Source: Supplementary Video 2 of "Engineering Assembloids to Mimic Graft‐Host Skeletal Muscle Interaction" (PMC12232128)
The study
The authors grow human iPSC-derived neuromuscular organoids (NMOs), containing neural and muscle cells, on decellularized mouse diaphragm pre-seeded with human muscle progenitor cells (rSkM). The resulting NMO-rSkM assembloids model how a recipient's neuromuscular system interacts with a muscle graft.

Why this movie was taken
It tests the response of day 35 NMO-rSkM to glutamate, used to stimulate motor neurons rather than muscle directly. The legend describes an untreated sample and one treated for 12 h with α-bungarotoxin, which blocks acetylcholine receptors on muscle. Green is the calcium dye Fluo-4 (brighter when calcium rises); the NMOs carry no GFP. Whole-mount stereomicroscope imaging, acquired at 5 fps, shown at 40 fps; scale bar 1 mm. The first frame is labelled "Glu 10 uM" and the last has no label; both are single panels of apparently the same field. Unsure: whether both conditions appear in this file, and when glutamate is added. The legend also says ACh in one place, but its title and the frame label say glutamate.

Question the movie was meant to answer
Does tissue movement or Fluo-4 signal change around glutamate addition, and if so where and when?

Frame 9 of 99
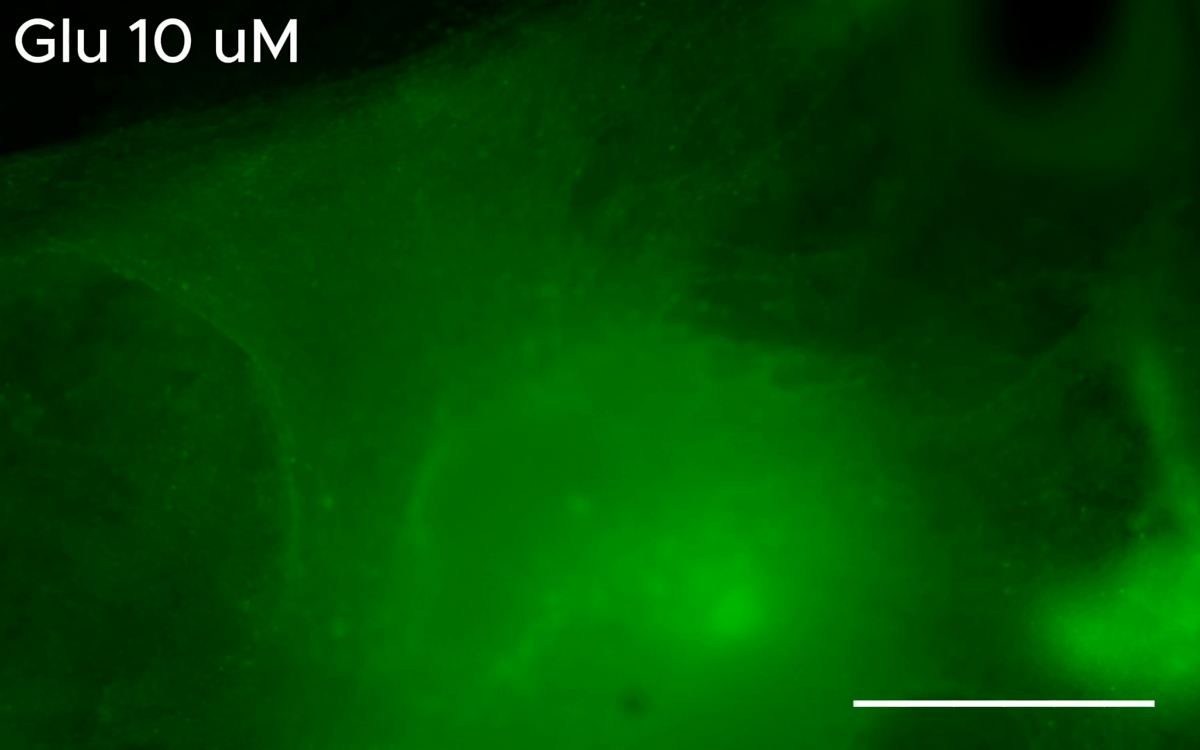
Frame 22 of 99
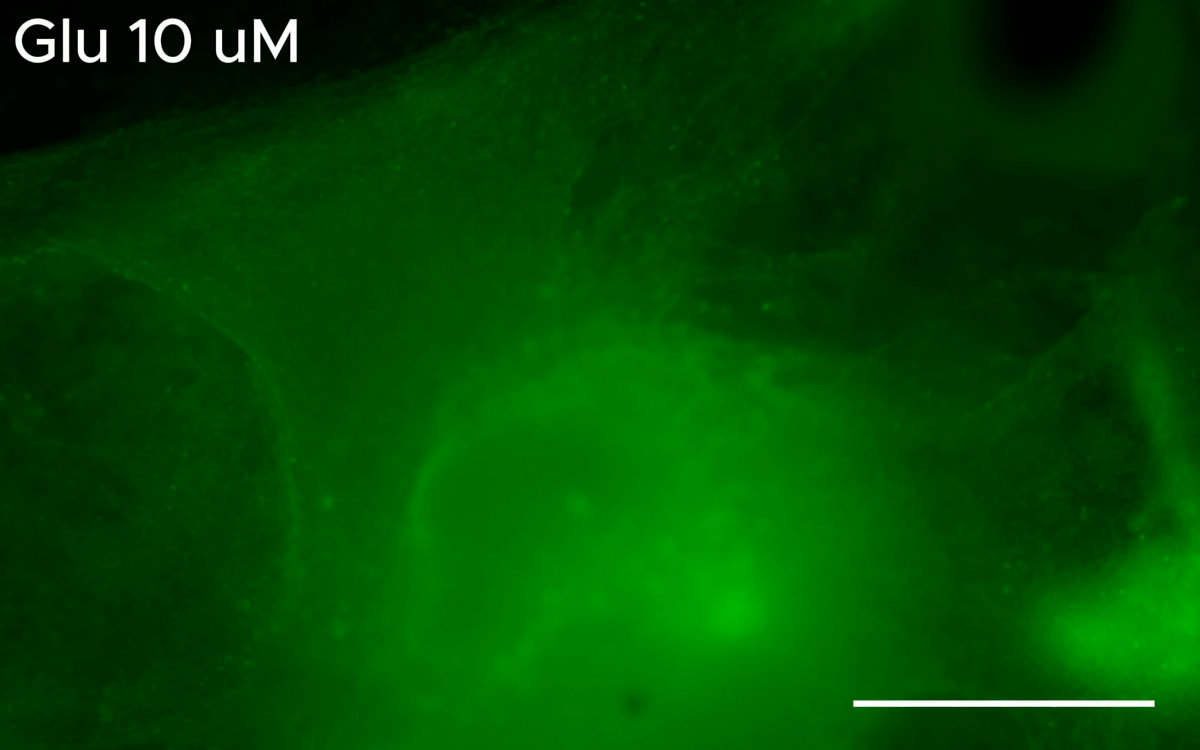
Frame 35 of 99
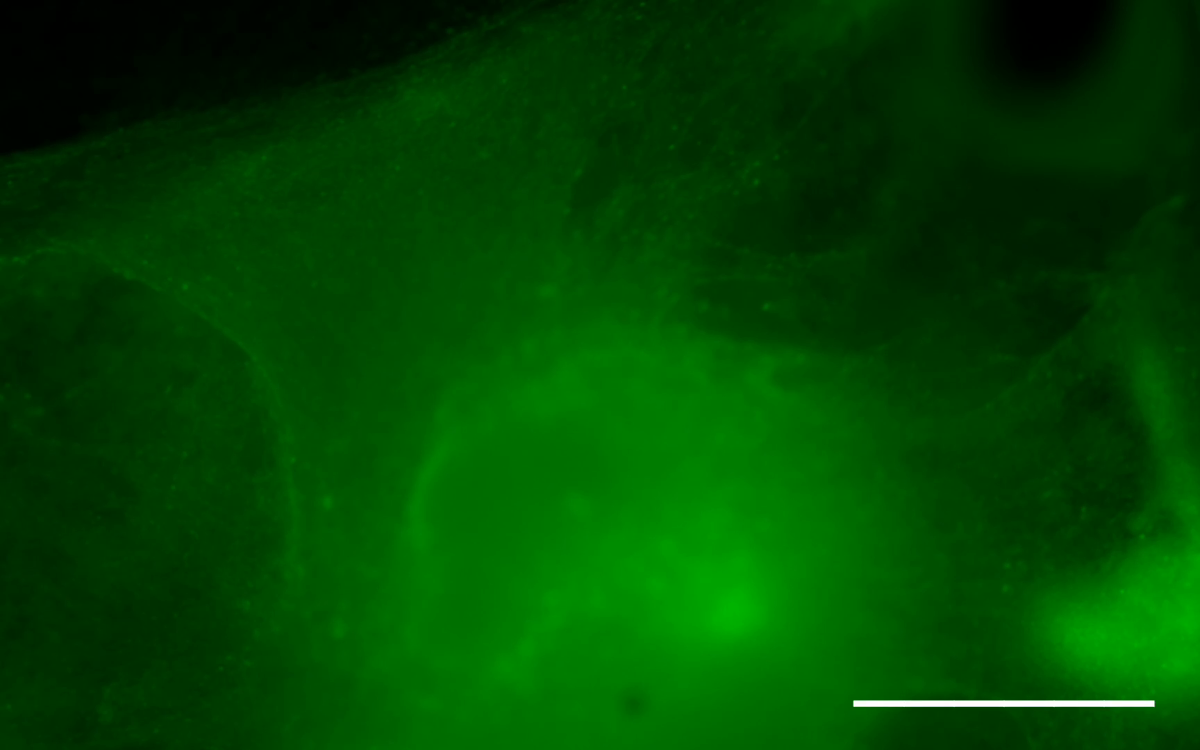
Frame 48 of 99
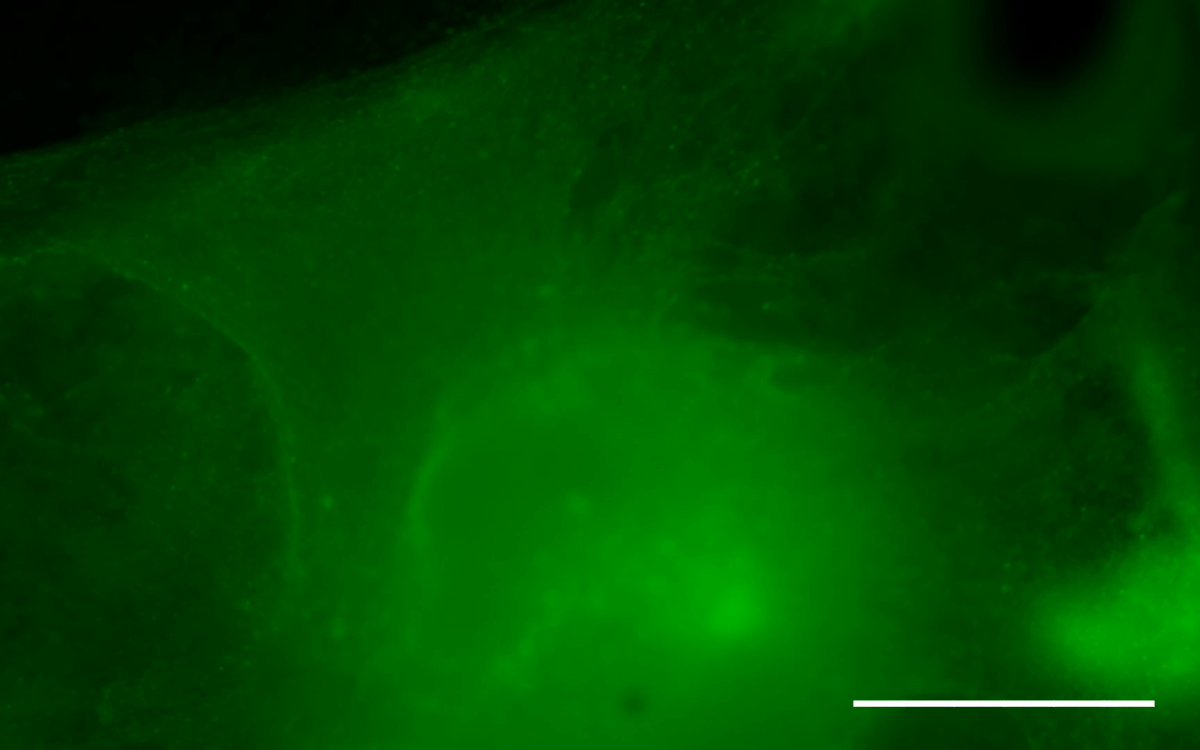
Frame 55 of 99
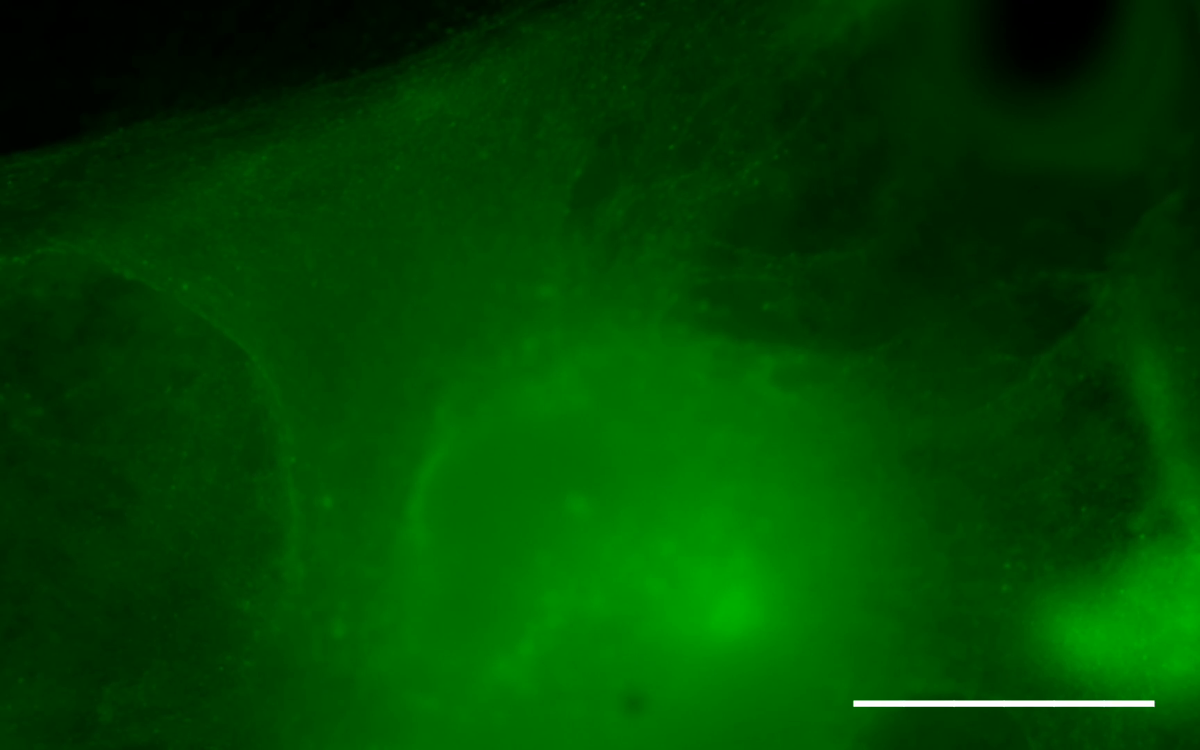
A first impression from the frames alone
Toxin also removes the slow crown response, which direct glutamate excitation of neurons should have preserved. In the untreated segment the crown gains roughly 10–15% in Fluo-4 over about 13 frames and is still slightly raised at frame 55. After toxin, no comparable band forms between frames 56 and 99. α-Bungarotoxin does not block glutamate receptors, so neurons or glia excited directly by glutamate should still respond. Inference: the crown may lie downstream of nicotinic receptors, either as slowly recruited muscle or as cells with α7 receptors. Other options are signals fed back from active muscle, a circuit altered by 12 h of block and earlier glutamate, or glutamate that never arrived in the second run. This complicates a simple reading in which toxin spares the neural half of the circuit.

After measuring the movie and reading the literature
Toxin silences the organoid rim's slow calcium rise
In one assembloid, glutamate makes the organoid rim brighten slowly, acetylcholine given directly also raises it slowly, and neither does so after a toxin that blocks acetylcholine receptors, so the rim is most simply read as muscle or muscle-driven tissue, although no cell type was identified.

The first reader saw the organoid crown brighten slowly on glutamate and noticed that this too vanished after alpha-bungarotoxin. Since the toxin spares glutamate receptors, they argued that directly excited neurons should still have answered.

The tests that would settle this are missing: no cell-type reporter, no vehicle-incubated control and no selective blockers. What follows is one apparent assembloid.

The observation holds. Before toxin the crown steps up at frame 9 and reaches +11.5% at frame 21, with 59 of 65 crown tiles above 5%. The sheet above peaks at once, and the slower rise spreads along the crown and down the left rim. After toxin 0 of 65 crown tiles and 0 of 170 core tiles exceed 1%. Fitting the original response at any onset leaves at most about 5% of it. A relative wobble of 0.6% remains, so a very small signal is not excluded. The tissue also changed shape between recordings.

Video 3 supplies the best available comparison. Acetylcholine bypasses the glutamate step, yet it raises 65 of 65 mapped crown tiles, again slowly (median 8 frames to 80% of peak, 7 with glutamate, 2 elsewhere with both), and toxin abolishes this as well. So acetylcholine alone can drive a slow crown rise. The match is imperfect. Much of the immediate acetylcholine step is shared with the core; relative to the core the crown gains 7.5% and peaks later than with glutamate; and the two maps correlate at only about 0.38.

Is there a neural signal that should have been spared? With glutamate the core changes little (median 1.4%), though 45 of 170 tiles pass 2%. With acetylcholine all 170 do. The core is therefore not dark to the dye, though scattered light from muscle may contribute. No clear neural glutamate signal is seen even before toxin, which weakens the expectation that one should survive it, without removing it.

I favour muscle or muscle-driven tissue downstream of acetylcholine receptors, at about 65%. Alpha7-bearing neurons or glia, lost excitability or muscle feedback, failed delivery and run-down all stay open. Cell type and mechanism are inferred.

The paper already states and plots that toxin abolishes both responses, with ROIs placed over myogenic areas. Figure 5 has no toxin test, and Fig S7 could be read only as a legend. The nearest outside result is PMC6516829, where glutamate-driven muscle calcium falls under d-tubocurarine or BOTOX. What is left as new is a spatial detail: a slow rim component that is lost with the rest. A neuron-specific calcium reporter and a vehicle control would decide it.

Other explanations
1. Rim neurons or glia with alpha7 receptors, about 9%: ACh excites the rim and toxin blocks it, as this also predicts. No positive marker.
2. Glutamate-excited rim neurons that lost excitability, or a signal fed back from active muscle, about 10%: not excluded; the moderate map agreement between agents leaves room.
3. Glutamate did not reach the tissue, or the clip misses it, about 8%. Against: moving bright streaks in post-toxin differences of both movies and the flat longer average in Fig 3l. Streaks suggest fluid motion but do not prove delivery; streaks also occur without toxin (frame 13).
4. Run-down, 12 h in culture, or remodelling, about 8%: untreated tissue answered both agents, but order and interval are unknown, no vehicle control is described in the passages read, and the tissue visibly changed shape.
5. Focus, drift, bleaching or display scaling as sole cause: unlikely (in-plane shift under half a pixel, core flat while crown rises); out-of-plane movement with contraction could contribute.

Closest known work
Nearest outside the source: PMC6516829 (opened by passages). Human 3D nerve-muscle co-culture; 50 uM glutamate raises GCaMP6 in muscle fibres near motor neuron clusters, and d-tubocurarine or BOTOX reduce it. Same logic; blocker differs, and the reporter is in muscle only, so spared neural calcium was not visible.
PMC12232128 (source, opened): the same BTX loss, without spatial analysis.
PMC7599749 (opened by passages): alpha-bungarotoxin stops myotube contraction and glutamate increases it; contraction, not calcium.
PMC8346474 (opened by passages): curare and botulinum toxin stop contraction in sensorimotor organoids.
PMC4544739 (abstract opening only): alpha-bungarotoxin blocks alpha7 receptors.
Left as new: only the slow rim component in one assembloid, its slow rise with both agents, and its loss with the rest.

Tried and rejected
In-plane drift as the source of the rise. A late crown rise after toxin above about 5-10% of the original size; smaller ones stay open. A response elsewhere after remodelling (tile search). My own first claim that the ACh and glutamate crowns are near-identical: withdrawn, since much of the ACh step is shared with the core. My own first claim that the core is simply invisible to the dye: withdrawn, since it brightens with ACh. Times in seconds: not relied on, since decays look shorter than in Fig 3l and 3n if each frame is 0.2 s. Videos 4 and 5 as rim replicates: saturated masses and moving edges prevent a clean test.

